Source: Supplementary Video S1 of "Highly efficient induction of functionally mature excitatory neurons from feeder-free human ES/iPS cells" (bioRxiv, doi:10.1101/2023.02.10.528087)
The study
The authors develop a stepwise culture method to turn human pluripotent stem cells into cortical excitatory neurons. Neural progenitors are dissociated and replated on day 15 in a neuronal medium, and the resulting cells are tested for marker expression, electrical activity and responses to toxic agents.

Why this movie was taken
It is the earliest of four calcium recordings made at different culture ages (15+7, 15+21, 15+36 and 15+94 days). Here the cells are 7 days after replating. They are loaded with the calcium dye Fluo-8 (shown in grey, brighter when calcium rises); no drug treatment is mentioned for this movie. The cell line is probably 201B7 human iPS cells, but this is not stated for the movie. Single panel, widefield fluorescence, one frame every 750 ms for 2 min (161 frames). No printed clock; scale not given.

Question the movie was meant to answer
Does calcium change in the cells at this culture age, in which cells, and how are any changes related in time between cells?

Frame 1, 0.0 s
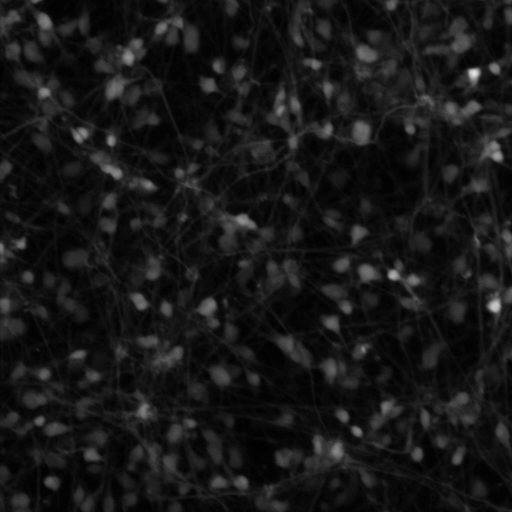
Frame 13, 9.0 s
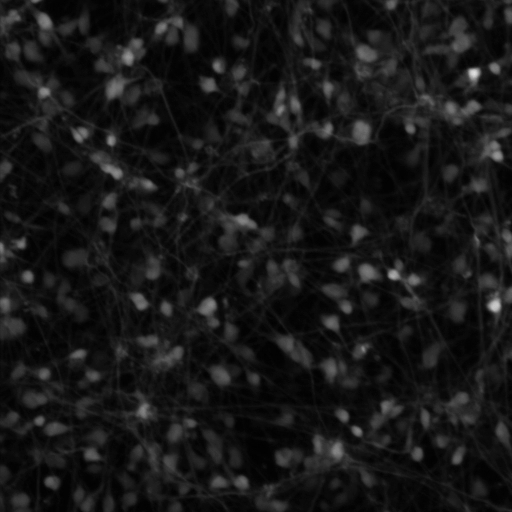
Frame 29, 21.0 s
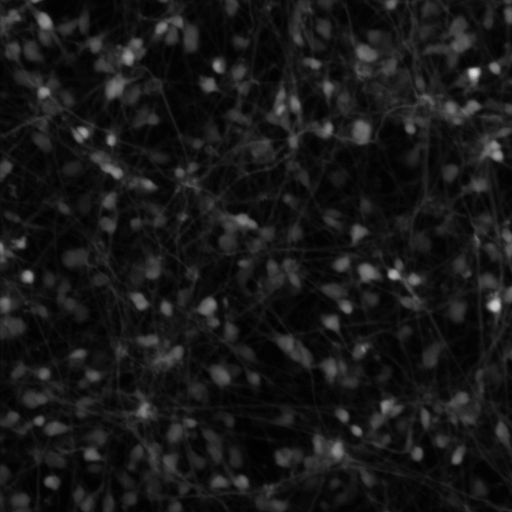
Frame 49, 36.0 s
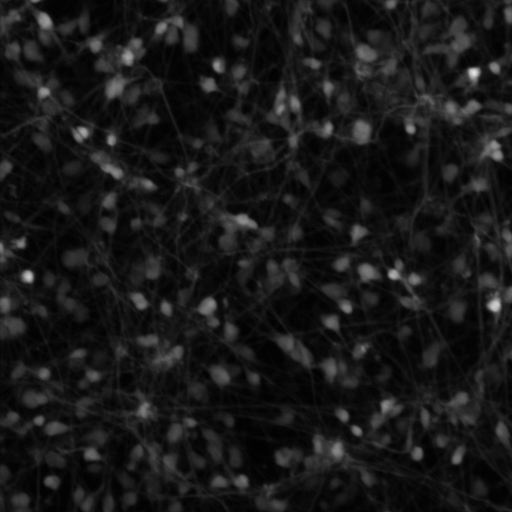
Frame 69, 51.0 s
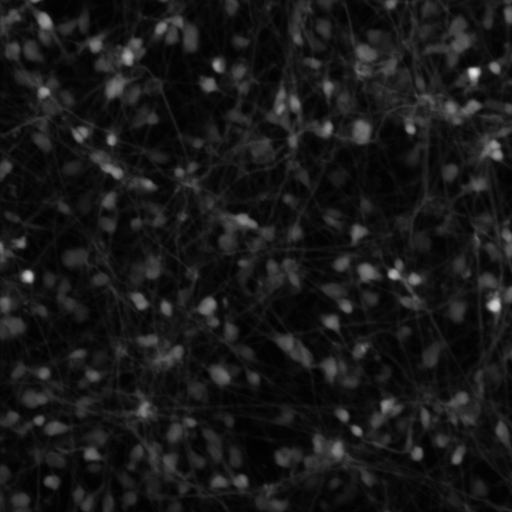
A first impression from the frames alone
Two nearby non-touching cells rise together again and again, while the touching neighbour keeps its own schedule. The notes record joint rises of the dim soma and the round soma in nearly every event, for example near 3, 9, 26, 30, 40, 48, 58, 64, 70, 76, 82, 92, 99 and 107 s. The teardrop cell in contact with the dim soma fires at other times. In a culture where almost all timing is independent, repeated co-firing of one pair is unlikely to be chance. Coupling would then be selective and not simply set by body contact. Inference: a gap junction between sister cells of one clone, an early synapse, a shared input, or a process of one cell lying over the other could explain it. The small response of the round soma (about 10% at some events) makes out-of-focus light or an overlapping process a serious alternative.

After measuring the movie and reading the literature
Two neighbouring young neurons pulse together, third doesn't
In one recording of week-old human neurons, two cell bodies with a gap between them brightened together in 17 of 18 events, with a thin branch bridging the gap, while a third cell touching one of them kept its own rhythm; what links the pair was not tested.

What links these cells was not tested: there is no drug, dye or electrode test at this age, and sampling is 0.75 s. What follows concerns one trio in one recording.

Seven days after replating, most active cells change calcium independently: mean correlation beyond 35 px is close to zero. The first reader picked a dim soma and a round soma, separated by a dark gap, that brighten together while a teardrop cell touching the dim one does not. This is confirmed. The pair correlates at 0.83 after local background subtraction, 17 of 18 dim events are matched within one frame (5.6 expected), and the teardrop correlates at about -0.1 with both. ROI size makes no difference.

Stray light does not explain it. Dim's signal falls to about 3% in the gap and returns to about 60% over the whole round soma; the amplitude ratio varies threefold, and the round cell has one large late rise of its own. These look like two cells.

'Non-touching' needs correcting. A thin branch carries dim's signal across the gap at 4 of 4 points, in both halves of the movie, and at 5 of 6 off-branch controls nothing is found. At round's edge the signal is less consistent, so contact is inferred. Round reaches half-rise about 0.26 s later in 16 of 17 events, which slower kinetics would also give.

Touching is not enough in this trio, but no general rule follows: strong correlation occurs in 2 of 8 very close pairs and 1 of 20 pairs at this spacing.

A rhythmic group lies below. All 18 dim onsets fall within a frame of its pulses (13.8 expected), and its members are dim's three best distant matches, yet r is only about 0.26 and round is not clearly locked. Removing the group leaves the pair at 0.83. Shared drive remains the main rival. Co-active pairs also occur in Video S2, 4 of 8,001, some possibly joined bodies.

The paper says 15+7 cells show only spontaneous firing-like flux; no main figure plots this age, and the supplementary figures were not supplied. Local synchrony is thus unreported, but expected: selective coupling, including a dendrite over a soma, is known in cortical pyramidal pairs, and neurite connexin with dye coupling in immature human neuronal cells. What is new is only the example.

I put a direct link at about 55% and shared drive at about 27%. Fast confocal imaging, paired patch, dye transfer, CNQX and carbenoxolone at 15+7 would decide.

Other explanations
1. Shared drive (about 27%; may coexist). Somata (331,322), (330,368), (343,415), up to 94 px apart, pulse together (r 0.82-0.94). 18 of 18 dim onsets lie within one frame of a pulse of the far two (shifted mean 13.8; 1.3% of shifts as high) and 11 of 18 in the same frame (mean 4.6; no shift as high). Group members (330,368), (343,415), (386,405) are the three best matches to dim among 52 active cells beyond 60 px. But r is only 0.25-0.26, the comparison was post hoc, and round is not significantly locked at zero lag (r 0.08-0.10, p 0.09-0.16; 0.25-0.27 one frame late). Removing the group leaves dim-round at 0.83; an unseen input remains possible.
2. Dim's process lying over round, no coupling (about 8%): branch exists, but the whole round soma changes at about 0.6 of dim's intensity change, far above the branch.
3. One cell with two bodies, or a cytoplasmic bridge or fusion (about 6%): the late separate rise argues against full continuity only.
4. Stray light (under 3%): gap slope near zero, variable ratio, nearer teardrop not contaminated.
5. Chance (under 1%): shift controls. The pair was picked by eye, but is the only one of 20 active pairs at 22-35 px with r > 0.7.

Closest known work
Nearest: PMC2859939 (opened, passages; Wang 2010). Rare selective electrical coupling of cortical pyramidal pairs: 5% of 201 pairs with touching or nearly touching somata; one coupled pair had a dendrite overlapping the other's soma. Same: selectivity, contact not sufficient. Differs: paired patch in rat/ferret slices; somata at most 5 um apart.
PMC12607754 (opened, passages; LUHMES 2025): immature human neuronal cells, connexin 43 on somata and neurites, dye transfer, blockers abolish synchrony. Differs: induced, culture-wide oscillations.
PMC5845705 (opened, passages; Makinen 2018): human PSC networks; earliest synchrony suggested to depend on gap junctions. Differs: network-wide.
PMC3342170 (opened, passages; NT2 neurons): activity can be synchronised within clusters.
PMC5511369, PMC7162653, PMC8284639: search abstracts only.
From memory, not opened: electrical coupling of sister excitatory neurons (2012); neuronal domains (1990s).
What is left as new: only this human iPS example at 15+7, a gap-separated pair with a visible branch beside an independent touching cell. No new mechanism.

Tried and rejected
Rejected by measurement: stray light, codec keyframes, drift, chance, ROI-size dependence.
Against my reading: amplitude r only 0.31; one branch-edge point fails in half 2; one of six control points slightly above its null; round not locked to the group at zero lag; 1 of 17 events has round first.
Also against a general 'contact does not matter': r > 0.7 occurs in 2 of 8 active pairs at 10-22 px versus 1 of 20 at 22-35 px; too few to decide, and (208,305)-(213,322), r = 0.98, may be one cell. So the contact claim is limited to this trio.
The first activity filter dropped fast rhythmic cells; without it 7 of 1,592 S1 pairs have r > 0.7, so the pair is not unique. Low-amplitude distant hits such as (450,108)-(453,419) may come from annulus subtraction and were not used.

